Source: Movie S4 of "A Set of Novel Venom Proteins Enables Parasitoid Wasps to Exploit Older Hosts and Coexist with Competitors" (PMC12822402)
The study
The authors compare two parasitoid wasps, Asobara japonica and Leptopilina drosophilae, collected in the same orchard. Both lay eggs inside Drosophila melanogaster larvae. The study asks how the two species use host larvae of different ages.

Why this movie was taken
It is one of four clips of a single wasp meeting a host larva, covering both wasp species and two host ages. This one most likely shows an adult female A. japonica (dark, winged, long antennae) with a third-instar, "older" larva (pale, elongated; 96 h after egg laying in the assays). Single-panel colour view under ordinary light; no fluorescent marker. The host strain in the clip is not stated. No clock or scale bar is visible in the frames supplied, and frame interval and scale are not given.

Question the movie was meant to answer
How do the wasp and the older larva behave during an encounter, and does the wasp attempt or complete egg laying?

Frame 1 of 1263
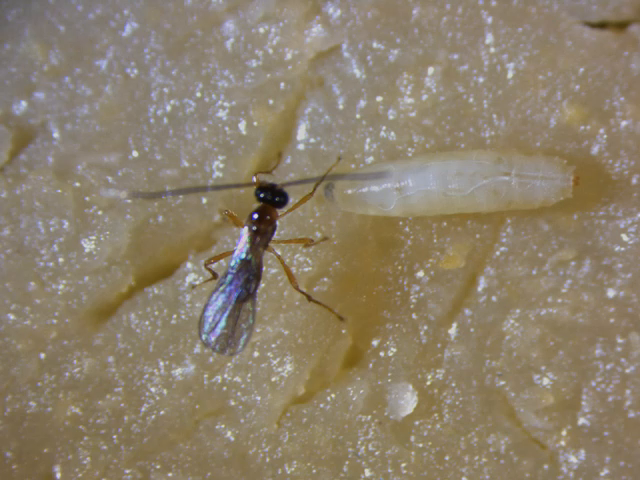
The system is an encounter between a parasitoid and its host, at the point where the wasp must decide whether to lay. A female, probably *Asobara japonica*, finds a *Drosophila* larva by smell, touch and vibration, then probes it with her ovipositor. In *Asobara*, a successful sting delivers an egg with venom into the body cavity. The host keeps feeding and developing, and the wasp larva consumes it from within, emerging from the fly puparium. Fly larvae can resist by rolling or crawling away when nociceptive neurons under the cuticle are triggered, and later by having blood cells encapsulate the egg. An older larva is a larger food supply, but probably stronger and harder to pierce, which is the trade-off this clip bears on.

At this moment the wasp is at the contact or inspection stage. She stands beside the larva's head end, marked by the dark mouthparts, with her antennae spread wide and one lying across its front segments, probably sampling its surface. Her wings are folded over her abdomen and no ovipositor is visible, so there is no sign of a sting. The larva is extended and uncurled, its tracheae showing through the cuticle and its orange-brown posterior spiracles fitting a third instar. One frame cannot show whether it is moving.

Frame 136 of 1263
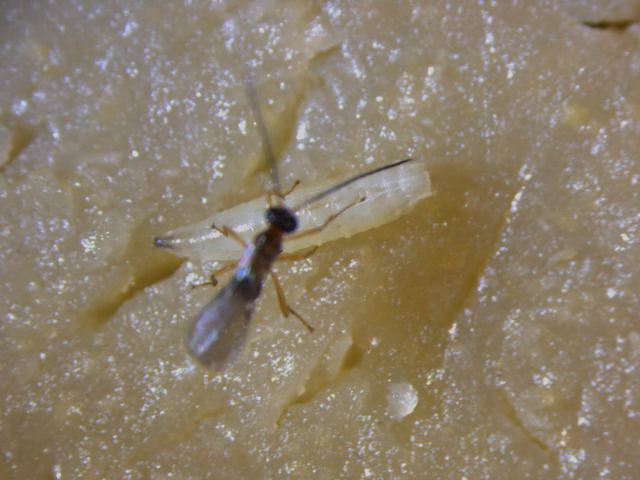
The wasp first turns to face the larva and steps closer, then stands while it crawls forward beneath her, so her approach and its own locomotion together bring its trunk within her reach. Its head passes beneath her, bends around near her legs, then stretches out beyond her, while its tail advances in uneven steps. This fits peristalsis, in which the ventral nerve cord drives muscle contractions from tail to head. It does not roll or reverse, so there is no sign yet of the strong nociceptive escape known from wasp attacks, although ordinary crawling and mild avoidance look alike here.

The wasp probably moves from inspection to preparing a probe. Her forelegs reach over the larva, and one antenna extends along it to the hind segments, now sharply focused. That antenna was blurred at the start, so it may then have hovered rather than touched. Late on, her wings and rear body lose focus and her dark abdomen shows only as a short stub, probably because she raises her rear to bend her abdomen forward beneath her. No ovipositor or piercing is visible.

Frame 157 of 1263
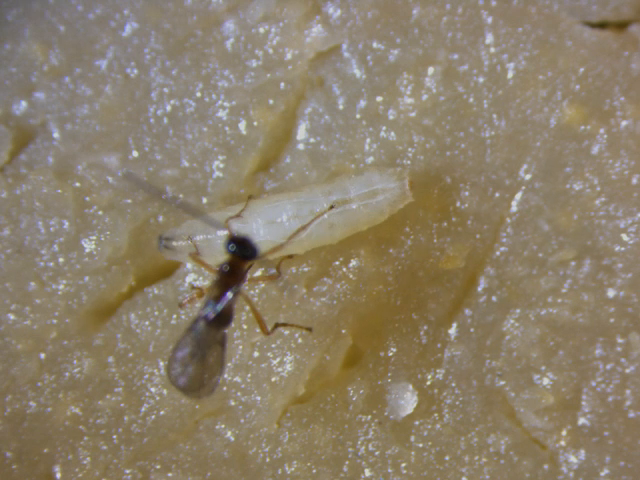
The larva shortens under the wasp while she pulls back, so the pair shifts without separating. Its head end stays nearly fixed while its tail draws forward and its trunk thickens, mostly early in the interval. Muscles in the body wall shorten each segment, and the incompressible blood inside pushes the trunk wider. This could be one phase of crawling or a mild flinch at her touch; it does not roll.

The wasp withdraws her head and thorax from mid-trunk toward the larva's front segments. Her hind foot stays planted while that leg flexes, so she adjusts her posture rather than walking away, and her forelegs still reach over the host. She lifts the antenna that lay along its back and holds the other raised, so antennal sampling has probably paused. Her abdomen stays a short stub beneath the wing bases, with clear wing beyond it, so she is probably holding it bent downward. Backing up could bring a forward-bent ovipositor into line with the flank, but none is visible.

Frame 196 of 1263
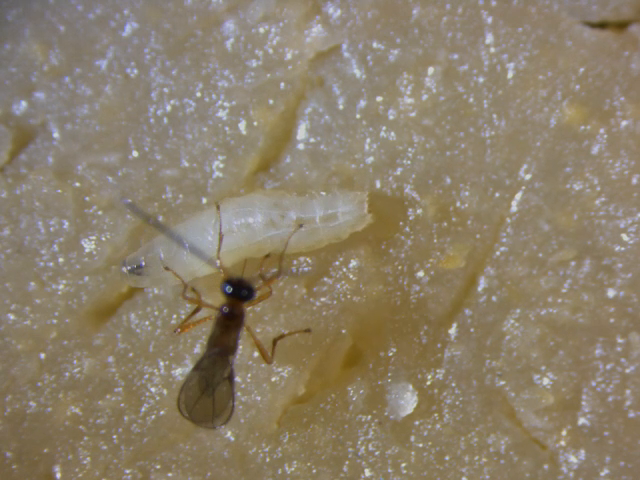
The wasp is probably shifting from inspecting the larva to bringing her ovipositor into reach, since she backs off its flank without breaking contact. Most of the retreat comes early. Her hind foot stays planted, her forelegs remain on its back, and her body straightens until her head sits just clear of the trunk. One antenna swings in from the side along the rear flank, then lifts away, so the sampling I thought had paused resumes. Little abdomen shows through her wings, which fits an abdomen curled forward beneath her. A fine dark line between her head and the larva could be the ovipositor or an antennal base; no piercing is resolved.

The larva first advances head and tail together, then stalls, its front half curving and its midtrunk bowing away from her. Uneven contraction of left and right body-wall muscles would produce this, either as a steering turn or mild avoidance of touch. It does not make a full escape roll.

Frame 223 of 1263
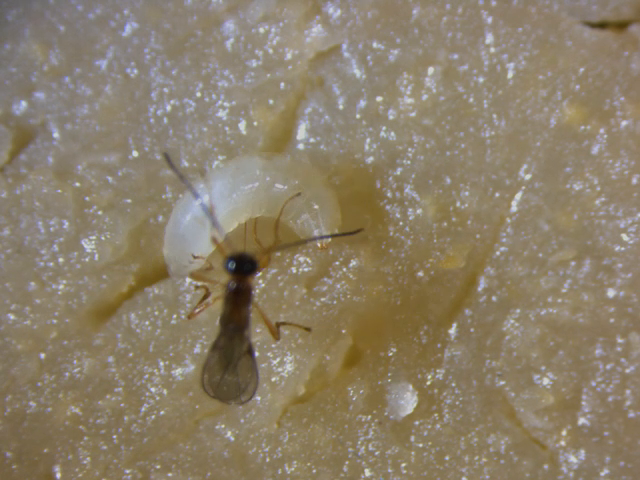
The larva now shows a strong defensive bend, probably because the wasp has begun to pierce its flank. It first stretches its head forward and holds its trunk nearly straight, then contracts the muscles on her side. Its tail swings toward her and its whole body closes abruptly into a C around her head, with the mouthparts tucked out of view. Crawling would not produce this. In other work, stings activate class IV nociceptive neurons under the cuticle, and a C-bend precedes escape rolling. No complete roll is visible.

The fine straight line from beneath her head to the larva's inner flank persists while both antennae swing elsewhere, so it is more likely the forward-directed ovipositor than the antennal base I allowed earlier. She keeps her hind foot planted and moves forward with the bending host, which would help keep an inserted ovipositor in place. The tip cannot be seen, so insertion is inferred and egg transfer unknown.

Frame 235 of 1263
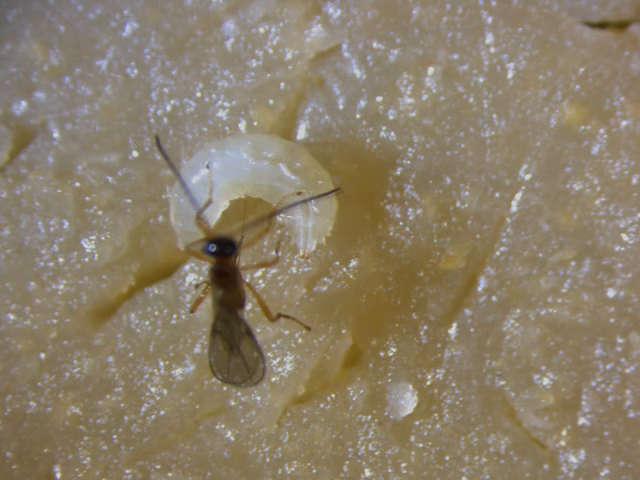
The wasp is probably holding her ovipositor in the larva's flank. When she swings her head and thorax aside, mostly in one late step, the fine line is exposed running back past her head toward the underside of her thorax, while its far end still meets the inner curve of the bend. An antennal base would have moved with her head, so this strengthens the ovipositor reading. The line also keeps contact as the flank shifts away, which fits an anchored tip, though the entry point is unresolved and egg passage cannot be seen.

The larva sustains its C-bend and closes it slightly as its tail curls inward, so its body-wall muscles probably stay contracted on her side. Both dorsal tracheae remain visible near the tail, so it has not completed a roll. She keeps one hind foot planted, steps a foreleg farther onto the host's front half, and probably braces against its movement. Whether venom is already weakening its escape cannot be judged.

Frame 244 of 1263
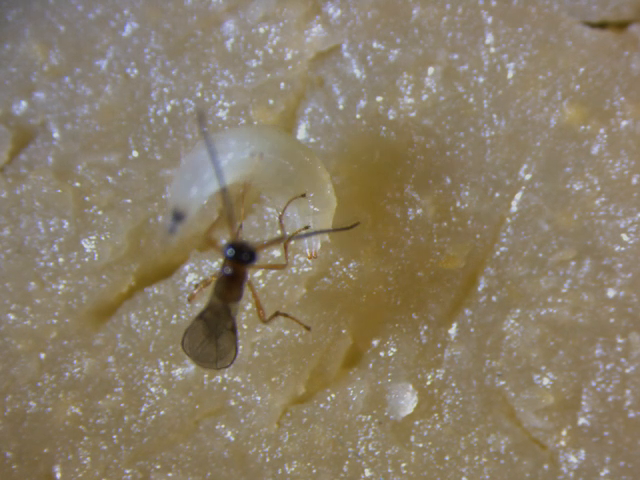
The larva partly releases its C-bend, probably trying to twist its front half free while the wasp's ovipositor stays lodged in its flank. In one abrupt movement its head swings outward and the mouthparts reappear, then the front half drifts out of focus, which suggests it is lifting. Its tail barely moves and both dorsal tracheae stay uppermost there, so any twist is confined to the front and no full roll follows. It can still switch contraction between body-wall muscles, so any venom has not paralysed it.

The wasp gives way without letting go. She pivots about her planted hind foot, swinging her thorax and wings around, and her foreleg loses its reach over the host's front half while other legs hold near its tail. The fine line still runs from beside her head to the flank, supporting an anchored tip. Faint dark specks appear in the trunk beyond it; they could be the tip seen through translucent cuticle, or host internal structures. Egg passage remains unseen.

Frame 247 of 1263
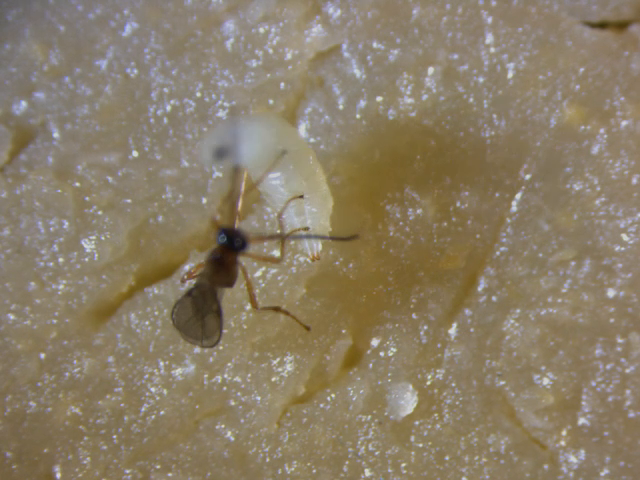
The larva now rears its front half off the food, probably trying to wrench free of an ovipositor still lodged in its body. Its head swings up and back toward the midtrunk and loses focus, while the tail stays planted, with both spiracles and tracheae facing up. Body-wall muscles can lift the front this way because blood pressure keeps the trunk stiff. The movement is forceful, so any venom still has not paralysed the larva, yet no full roll follows.

The wasp keeps her hold. A glossy, straight shaft beside her head now reaches the raised front segments, next to a blurred antenna. It is thicker than the fine line of moments before, so it is more likely one of her legs propped against the lifted body, with the ovipositor hidden alongside, than the ovipositor itself. One foreleg again extends over the trunk, her hind foot stays planted, and her thorax and wings pivot slightly farther, so she probably gives with the pull. With the fine line not separately visible, continued insertion is inferred, and egg passage cannot be seen.

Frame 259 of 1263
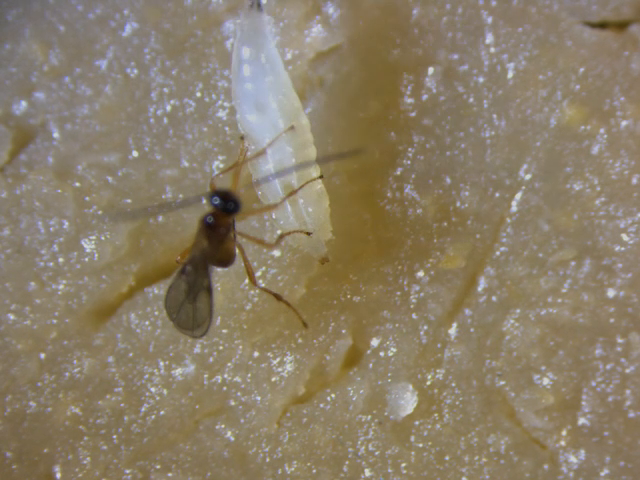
The larva abandons its rearing and stretches away from the wasp, probably switching from wrenching to crawling escape. It unfolds abruptly, throwing its head forward and bringing its front half back to the food, then lengthens more slowly until the mouthparts pass out of view. Its tail stays almost in place while the segments narrow, as expected when circumferential muscles squeeze the blood-filled trunk longer. Both tracheae remain uppermost, so it has not rolled, and this vigour again argues against paralysis.

The wasp follows, moving her head and thorax toward the host while her hind foot stays planted and other legs keep hold. Both antennae are now spread and raised. The glossy shaft proves to be a leg: its far end carries dark claws set against the larva's front flank, and since both forelegs are accounted for it is probably the middle leg of her far side. A much thinner straight line runs close beside it to the edge of the flank, so the forward-directed ovipositor is probably still in place and the host's stretch has not pulled it out. Its tip is hidden, and egg laying remains unproven.

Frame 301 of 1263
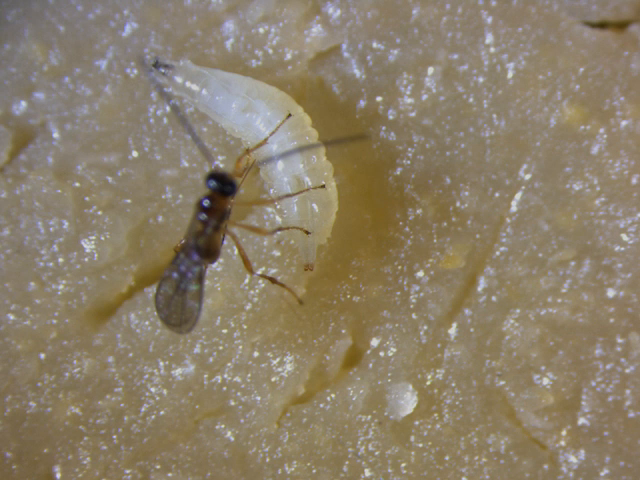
The larva gives up its stretch and is probably held at the flank by an inserted ovipositor. Its front half first sweeps back toward the wasp's side, bending the trunk into an open arc as body-wall muscles on her side shorten. Its tail shifts only slightly, so the crawl I inferred earlier gained almost no ground. It then stays nearly still, with both spiracles and tracheae upward and no roll. It may be bracing or tiring. Venom is also possible: stings of several *Asobara* species paralyse larvae briefly, and *A. japonica* venom on its own can paralyse its hosts lastingly or kill them (PMC7828074). This pause is too short to tell.

The wasp keeps her legs across the host and barely shifts while her antennae continue to swing. A fine, straight line now runs along her thorax, past her head, to the inner flank, separate from both antennae and the forelegs. This is the clearest view yet of a forward-directed ovipositor. Her steady posture fits sustained insertion, but neither its tip nor an egg is visible.

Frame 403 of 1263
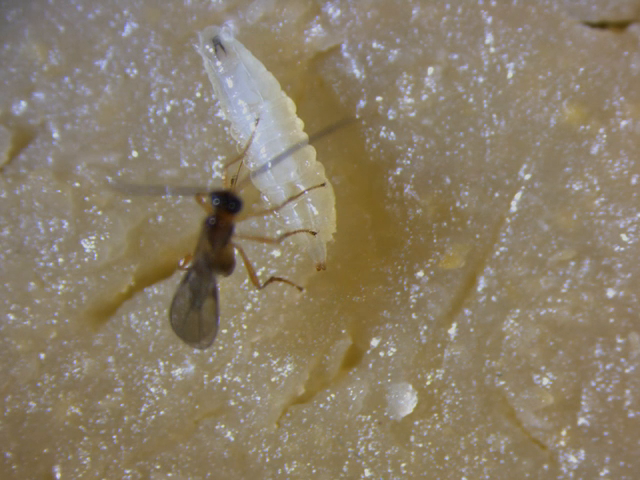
The larva is probably losing its active defence while the wasp keeps her ovipositor in its flank. Its C-bend opens gradually, the front half drifting away from her while the tail hardly moves. The trunk shortens, its segment folds deepen, and the mouthparts draw back until they show through the cuticle of a blunted head. No abrupt swing, peristaltic wave or roll appears, unlike the earlier wrenching. This longer quiet spell makes venom paralysis more plausible than before, but a braced, contracted larva could look similar, and neither recovery nor a touch response has been tested.

The wasp stays nearly still on firmly placed legs for most of this time, with only her antennae sweeping, and the fine line runs past her head to the flank, as sustained insertion requires. Late on, she abruptly draws her head back and tilts, throwing her wings out of focus. The line still spans the gap to a fold in the flank, and more of it is now exposed, so she is repositioning her body around an inserted ovipositor rather than withdrawing it. No egg is visible.

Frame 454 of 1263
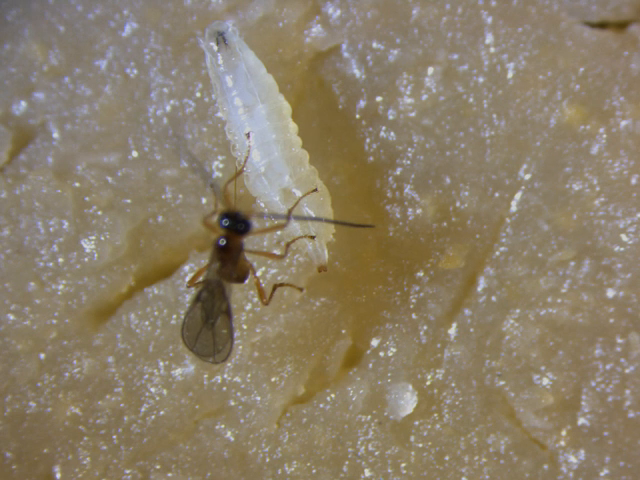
The wasp is probably keeping her ovipositor in a host that has almost stopped resisting. She eases her head and thorax back early, then holds still with her legs on the larva and the food barely moving. The fine straight line stays visible between her head and a fold in the flank, distinct from the jointed foreleg beside it. Her clear wings show no abdomen behind her, as expected if it is curled forward beneath her body. Only her antennae stay active, one sweeping around to cross the larva's tail.

The larva stays straight and shortened; its mouthparts edge forward, but no peristaltic wave, bend or roll follows. Continued stillness beneath a moving antenna favours venom paralysis over bracing, although it is unclear whether the antenna touches the cuticle. A prolonged insertion would allow egg laying, but neither the tip nor an egg is visible.

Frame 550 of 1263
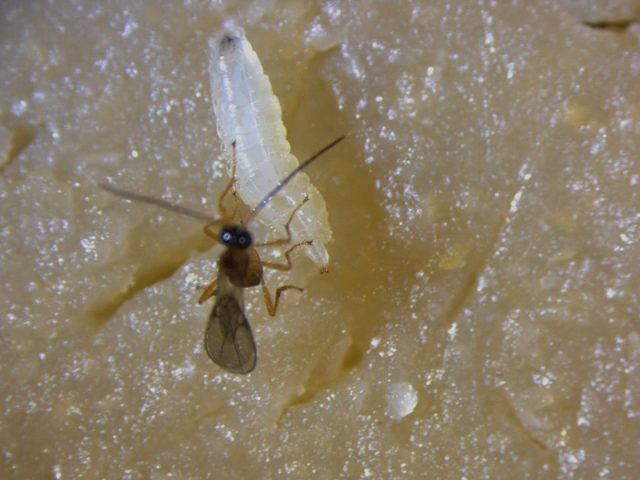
The wasp is probably still holding her ovipositor in a subdued host while adjusting her body around it. Her thorax and wings pivot by small amounts, but her legs stay braced and the fine line between her head and the larva's flank can be followed most of the way, less clearly at the end. As she turns, a rounded amber body emerges further from under her thorax. It is probably her abdomen curled forward, although a hind-leg base could contribute. Her antennae keep sweeping, often raised clear of the host, so they may be sensing its surroundings more than touching it.

The larva lies almost still at first. In the second half of the interval its midtrunk narrows and shifts, its rear segments bulge and its head blurs, and the foreleg resting there moves with it. The change is gradual and coincides with her backward pivot, so traction from her legs and ovipositor could cause much of it. A weak contraction is also possible, which would mean that any paralysis is partial. No crawling wave or roll follows, and no egg is visible.

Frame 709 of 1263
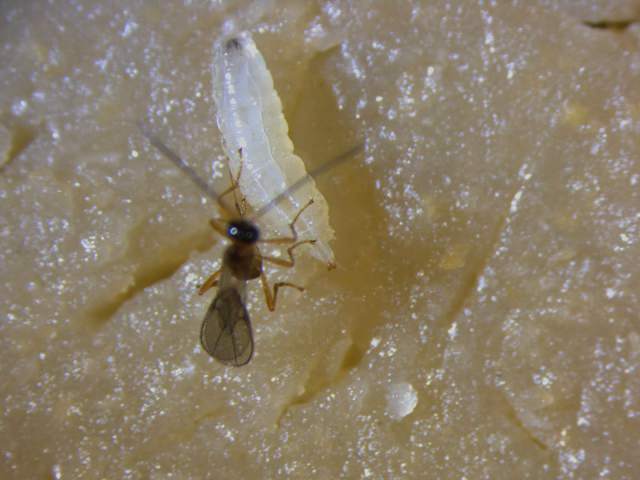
The wasp probably keeps her ovipositor in a host that stays subdued, so the sting continues rather than ending. She makes one early adjustment, drawing her head and thorax back and turning them. This exposes a dark-tipped piece beneath her head that stops short of the larva, with a thinner amber shaft running on from its tip. These are probably the ovipositor sheath, which stays outside the host, and the bare ovipositor. Once she turns, the shaft can be followed under her foreleg to a notch in the mid-trunk flank, probably the entry point. She then barely moves: her hind foot stays planted, her other legs hold the larva, and her antennae make small sweeps, mostly raised out of focus above it. The exposed shaft keeps about the same length, so she holds a steady depth rather than stabbing repeatedly.

The larva's front half swings a little with her adjustment, then stays straight, with no crawling wave, bend or roll. No recovery has developed, so continuing paralysis fits, though a braced larva is not excluded. No egg is visible.

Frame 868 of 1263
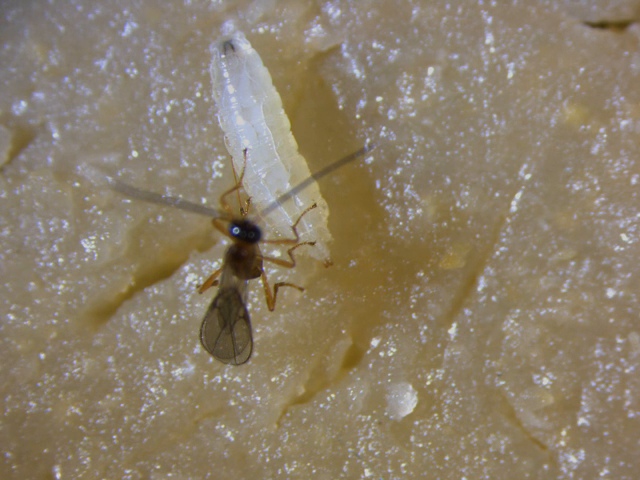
The wasp probably keeps her ovipositor in a host that is still largely immobile, so the sting continues rather than ending. Her head, thorax and braced legs hardly move, and the fine line from her head to the larva's flank persists beside the foreleg. Only one antenna makes a clear sweep, early on, outward and away from the larva. Both antennae then stay raised, so she is still not examining its surface with them. Such a long hold would allow egg laying, but no egg is visible, and she could equally be feeding in more venom or assessing the host through her ovipositor.

The larva stays straight and barely shifts until the last step, when its tail tip draws in slightly and the spiracles move toward the trunk. This weak shortening suggests some hind muscles can still contract, so paralysis is probably partial. Forward crawling also begins with tail contraction, but no wave follows here, so recovery is not shown.

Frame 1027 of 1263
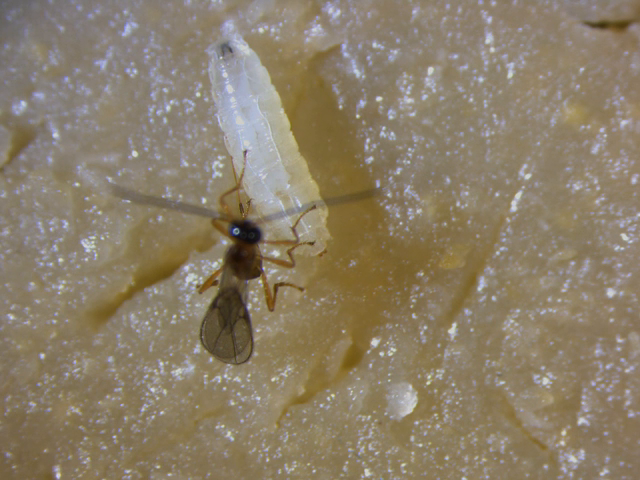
The wasp probably continues the same sting. Her head, thorax and braced legs stay in place, and the fine line beneath her head still runs past her foreleg to the notch in the mid-trunk flank, its exposed length unchanged, so the ovipositor is held at a steady depth. She makes one clear movement late on: the antenna over the larva's tail swings down into sharp focus, close to its surface, then lifts again. This could be a brief check of the host, but contact is uncertain.

The larva does not answer that approach with a bend, roll or crawling wave. Its tail tip and spiracles instead draw slowly toward the trunk, by about a twentieth of its body length, while its head hardly moves, continuing the shortening seen last time. That gradual change fits low, sustained body-wall muscle tension better than the start of a crawl. Partial venom paralysis therefore remains likely, with little sign of recovery, although traction from her legs could contribute. No egg is visible.

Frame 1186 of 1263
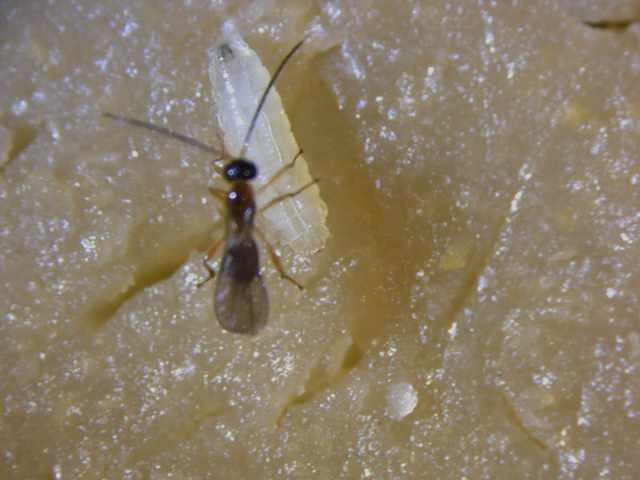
The wasp ends the sting, withdrawing her ovipositor from a host that still does not resist. She holds the same braced posture for most of the interval, with the shaft ending in the flank notch. She then shifts her head and thorax back, the shaft leaves the flank within a few frames, and the drawn-in cuticle springs smooth, as it would when a held tip comes free. Straight afterwards her dark abdomen swings back behind her thorax beneath the wings, where earlier only clear wing showed. This strongly supports the reading that her abdomen was curled forward to drive the ovipositor into the larva. She sweeps one antenna along its front half, perhaps inspecting it again, and steps forward along its body.

The larva stays straight, with no bend, crawl or roll during withdrawal or as she moves over it. Because it fought vigorously earlier, this lack of response favours lasting venom paralysis over bracing. The long insertion followed by voluntary release fits completed egg laying, but an egg would have to be confirmed by dissection.

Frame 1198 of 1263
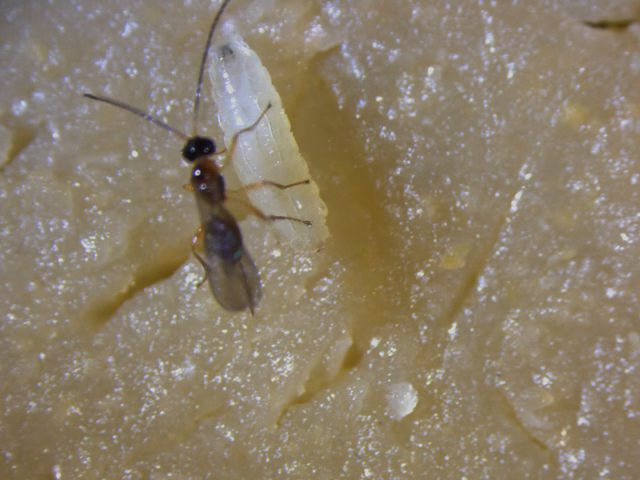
The wasp is leaving her host, walking along its flank toward its head end and drifting off to the side. Her steps are orderly: a foreleg lifts, reaches forward and lands on the mid-trunk while the middle leg stays planted, then the hind leg steps from the food onto the larva's tail segments. Her head moves clear of the trunk, and the antenna that lay over its front half swings off it, which weakens my suggestion that she was inspecting it again. Her abdomen stays extended behind her, so she shows no sign of a second sting. A dark, pointed line at her wing tips could be the ovipositor sheath at rest, or a folded wing edge.

The larva does not bend, crawl or roll, even as feet land on its trunk and tail. This is a light touch test, and its failure to respond fits continuing venom paralysis, though not necessarily complete. It cannot show whether an egg was laid.

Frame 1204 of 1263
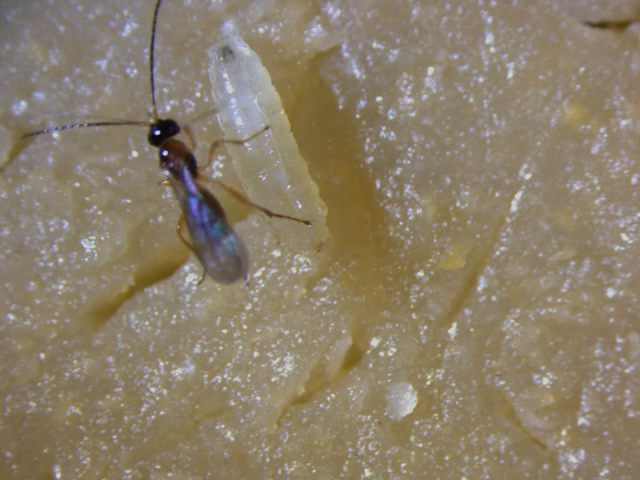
The wasp continues to leave her host, drawing her body off its flank by an orderly walk. Her middle leg lifts first while the foreleg and hind leg stay planted, and it lands farther forward on the mid-trunk, close to where the foreleg had stood. The foreleg then lifts and reaches, blurred, toward the larva's front segments, while the hind foot stays on the tail segments. Hind, middle and front legs of one side stepping in turn is the back-to-front wave that insects commonly use when walking slowly, with motor circuits in the thoracic ganglia setting the order. Both antennae now point ahead and outward, clear of the larva, and her abdomen remains behind her, so she shows no renewed inspection or second sting.

The larva stays straight, with its mouthparts still and no bend, wave or roll as her feet shift on its cuticle. This repeats the light touch test and again fits continuing venom paralysis; recovery and egg laying remain untested.

